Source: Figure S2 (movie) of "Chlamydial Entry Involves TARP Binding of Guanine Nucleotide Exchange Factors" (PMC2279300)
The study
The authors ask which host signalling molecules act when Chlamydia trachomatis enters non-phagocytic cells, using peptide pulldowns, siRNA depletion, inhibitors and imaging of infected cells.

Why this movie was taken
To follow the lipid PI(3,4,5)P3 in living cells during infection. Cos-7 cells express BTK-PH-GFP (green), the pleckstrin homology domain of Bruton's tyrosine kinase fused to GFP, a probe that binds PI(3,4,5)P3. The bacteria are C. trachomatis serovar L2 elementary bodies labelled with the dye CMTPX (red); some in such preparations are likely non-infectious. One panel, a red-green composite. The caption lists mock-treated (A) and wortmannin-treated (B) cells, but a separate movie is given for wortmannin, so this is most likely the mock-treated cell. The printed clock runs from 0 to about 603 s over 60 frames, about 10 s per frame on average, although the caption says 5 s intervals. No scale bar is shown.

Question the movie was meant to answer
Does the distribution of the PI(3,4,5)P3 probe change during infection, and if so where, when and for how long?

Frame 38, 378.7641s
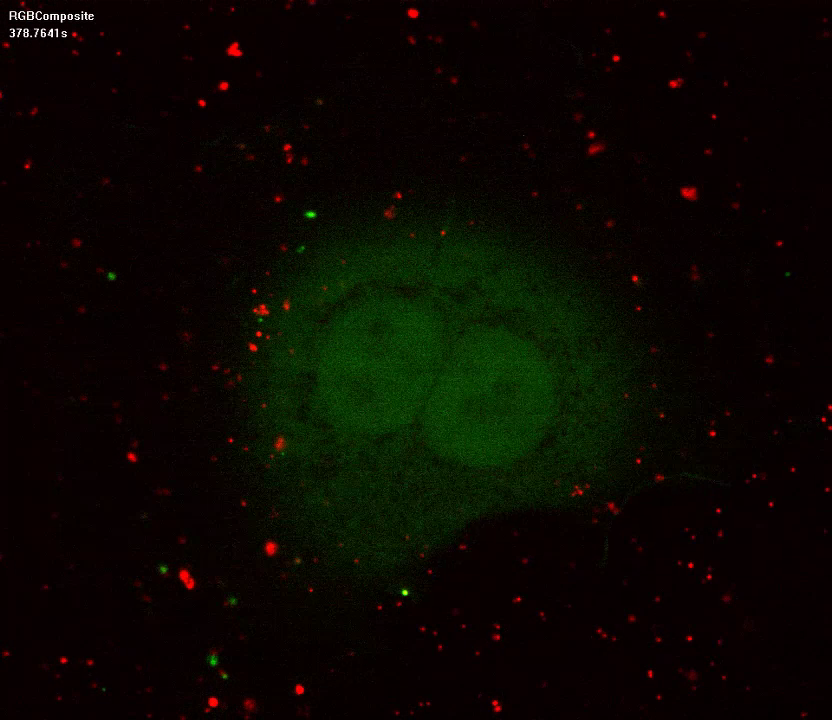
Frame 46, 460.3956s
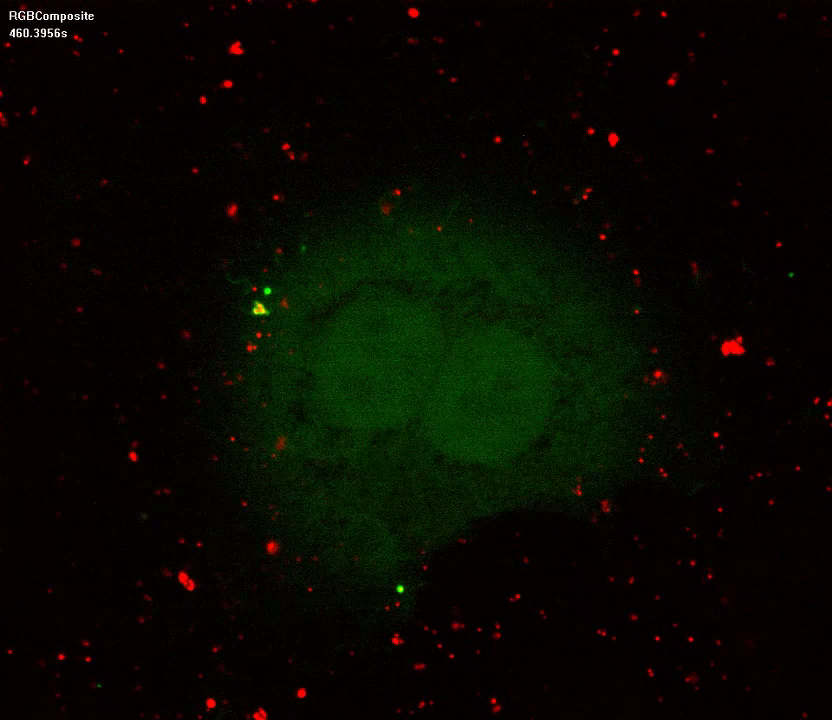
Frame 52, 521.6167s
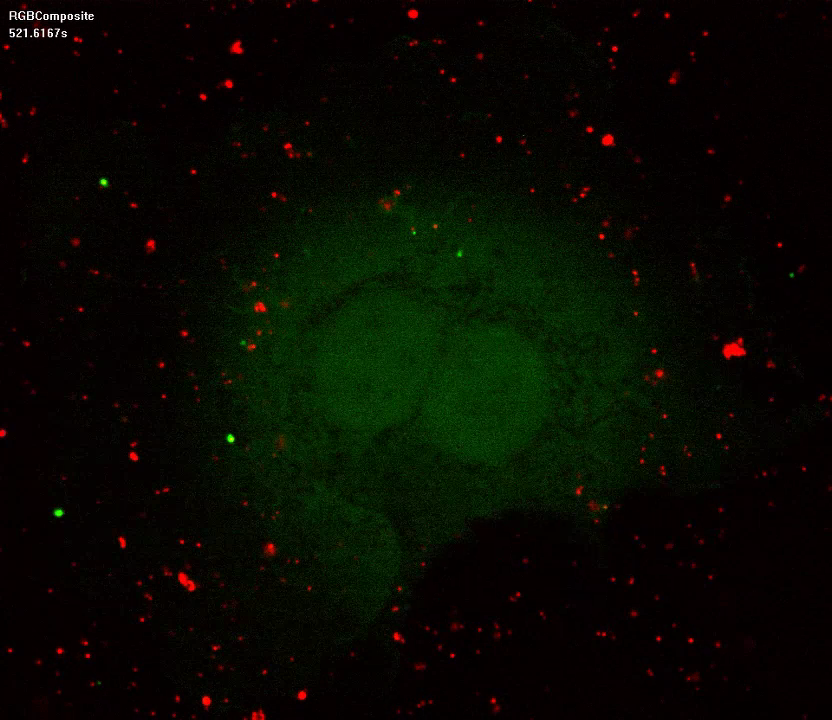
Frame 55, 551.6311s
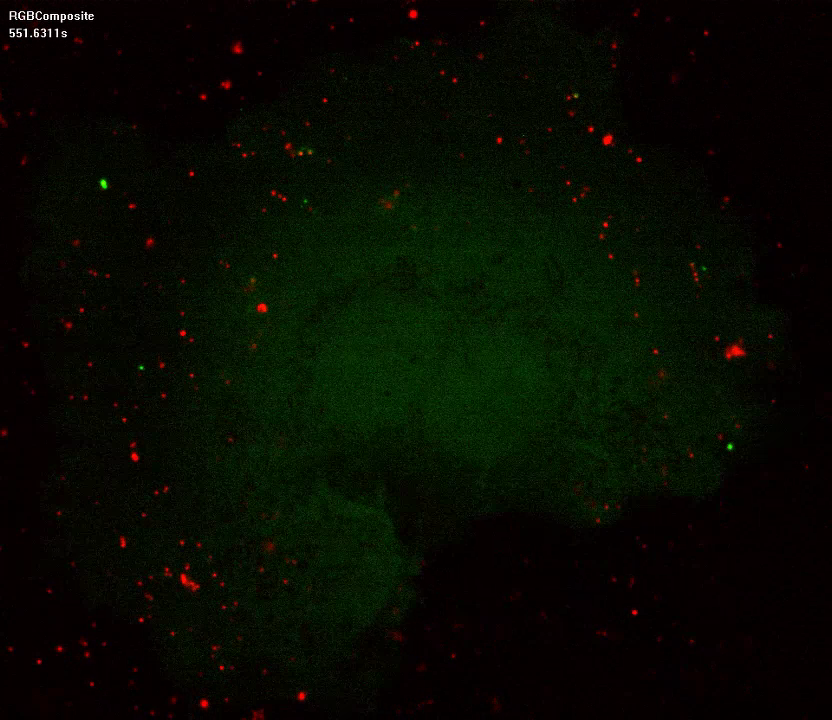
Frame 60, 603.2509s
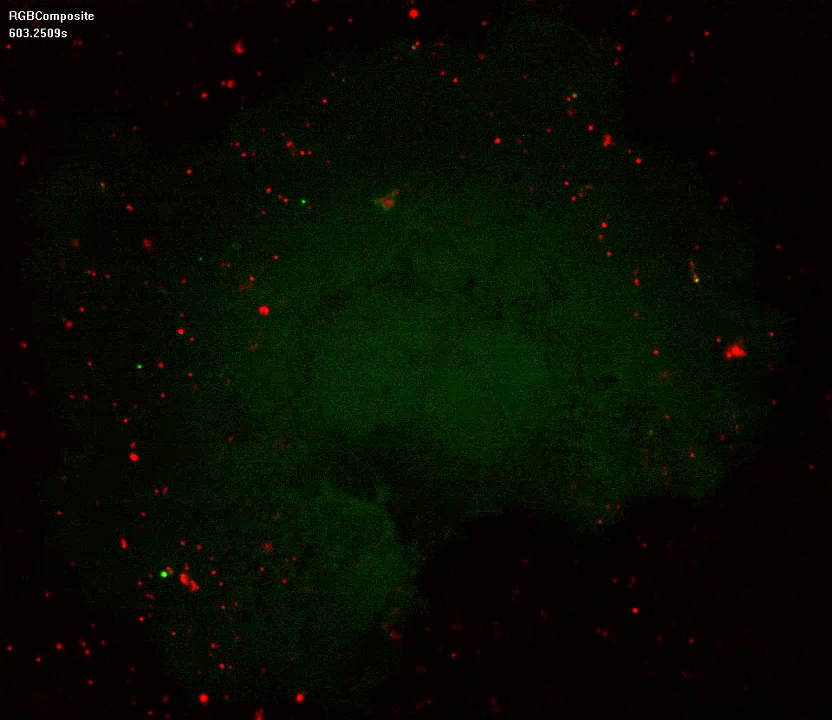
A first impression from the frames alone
A bacterial cluster compacts and seems to sink into the cell after its PI(3,4,5)P3 pulse, possible indirect evidence of entry. Seen: the cluster is lobed, with several CMTPX points, through the 379-460 s frames. Probe rims it at about 450-490 s, and it becomes one compact round CMTPX body by about 542 s at the same position. At earlier low focal planes (frames 18-19, 28, 32-34) it was faint and blurred. At the low plane of frames 55-60 it is bright and sharp, while a large CMTPX particle toward the lower flank and small neighbouring perinuclear bacteria fade as expected. That within-frame reversal is hard to explain by focus drift. Inference: the cluster moved down relative to its neighbours, as if gathered into a shared compartment after local lipid synthesis and clearance. The notes left entry unresolved and did not use this relative depth cue. Alternatives are rolling into a dip of the cell surface, local thinning of the cell, or loss of some bacteria from the clump.

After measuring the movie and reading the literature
Bacterial clump rounds up and drops after signal
One clump of Chlamydia on one cell was lit all over by a one-minute burst of a signalling lipid, became rounder, and ended up lower than its neighbours, but other lit bacteria did not drop in general, so entry is possible and not shown.

Entry of this clump cannot be tested in the movie: there is no z-stack, membrane marker or outside staining. The one test available, whether bacteria that have a lipid pulse then move lower, failed as a general rule: nine pulsed particles did not differ from the rest in any of three versions (p = 0.37, 0.78, 0.46). What follows concerns one clump in one cell.

That clump does what the reader described. It can be followed in every frame. The PI(3,4,5)P3 probe inside it rises to a peak at frame 46 and is gone by frames 50-52; it is not bleed-through. Its long axis shortens from about 15 px to 12 px by the pulse and about 10.5 px at the end, while area falls only about a quarter, so 'rounds up' is fairer than 'compacts'. For two frames the upper lobe leaves the plane and returns, so the clump turns or rearranges in depth.

The depth cue survives a stricter test. With lamella-to-nucleus green as a focus measure, and planes closely matched, the clump brightened by 1.6 to 2.0 log2 while 5 of 5 tracked neighbours within 60 px stayed flat or faded. It ranks 4th of 88 and 1st of 82 well-tracked particles: extreme but not unique. Saturation, a gain step and changing focus blur the timing.

The step to entry is weak. Of unpulsed particles that began high, 4-7 of 28 also moved down. Earlier probe bodies beside the same clump were not followed by sinking. Rounding starts slightly before the bright pulse. One late-arriving EB just above also came lower without a prior pulse. The three pulsed particles that began high all shifted down, but that subset was picked afterwards. I put envelopment or uptake at about 40%, close to passive rolling or settling at about 38%, and completed uptake into one shared compartment at 12%.

The wortmannin movie has no pulses and no matched clump.

The paper reports the pulses, but no passage I found mentions depth or shape. Its Figure 3A is frame 25 of this movie and includes this clump about 200 s before the event. The nearest known work reads uptake of labelled EBs from loss of signal at the membrane plane; cups around several EBs and PI(3,4,5)P3 at EBs are known. This is a single, well-measured example of a known kind.

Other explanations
1. Passive roll or settling of a surface-bound clump into a dip or down the flank (about 38%). For: upper lobe disappears and returns at f50-52, as in a tumble; unpulsed particles also descend (4-7 of 28 that began high). Against: overlap with whole-clump lipid labelling; lateral motion only a few px.
2. Local lowering of the cell surface (about 12%). For: the 'up' EB shifts the same way. Against: 5 of 5 other neighbours within 60 px do not follow; local green relative to nucleus did not fall (0.74-0.83 early, 0.80-0.86 late).
3. Focus drift or display scaling alone (about 5%). Against: within-frame reversal against neighbours and matched planes. Saturation and the gain step blur size and timing.
4. Loss of some bacteria (about 20% as a contribution, not exclusive). Total red falls from about 21,000 to 15,000-17,700, but saturation and focus prevent a count; it cannot explain brightening at the low plane.
5. Replacement by another particle (below 3%). Against: continuous track.

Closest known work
Nearest: PMC11164928 (opened, passages; its preprint PMC10571596 too). Live Cos-7 with CMTPX-labelled C. trachomatis; recruitment followed by loss of EB signal at the membrane plane in about 180-300 s is the read-out of entry, and wortmannin slows uptake from 180 to 320 s. Same: inferring uptake from plane-dependent EB signal after recruitment. Different: dynamin 2 and actin, and no clump rounding or depth order in the passages read.
PMC5955597 (opened, passages): Akt-PH-GFP at EBs, PI3P around motile early vacuoles, macropinocytosis-like entry not inhibited by wortmannin; no depth trace of a clump found.
PMC4336559 (opened, passages): cryo-ET of EB clusters and of several EBs being enveloped in phagocytic cups; static.
PMC5518268 (opened, passages): PIP3 puncta with clusters of internalised bacteria at 4 h via TepP; later stage.
PMC5813501 (abstract opening only): PIP3 in macropinocytic cups.
Left as new: one live example of a whole clump that is labelled, rounds up and changes depth against neighbours.

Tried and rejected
Focus drift alone: rejected by plane-matched neighbours. Bleed-through: rejected. Particle swap: rejected. 'Pulse then descent' as a rule: rejected in three versions of the test (p = 0.37, 0.78, 0.46). Other multi-EB clumps as comparators: the large unpulsed aggregate near (187,580) also scores positive (+0.95 to +2.66) but was not yet there at f33 (a check montage), so its early value is not valid; the other high multi-EB objects score -0.50 to +0.29. A second possible sinking clump at (388,210) merges with a neighbour and is not counted. Exact timing of descent: not measurable, since high-plane frames f44-53 are insensitive and saturated; a small shift is seen by f49 (224 v 137 at f36) and the large one from f52. Wortmannin movie: 14 initially high of 82 tracked, 1 above 1.5 log2, in a dark off-cell area near the image edge; too few for a control.

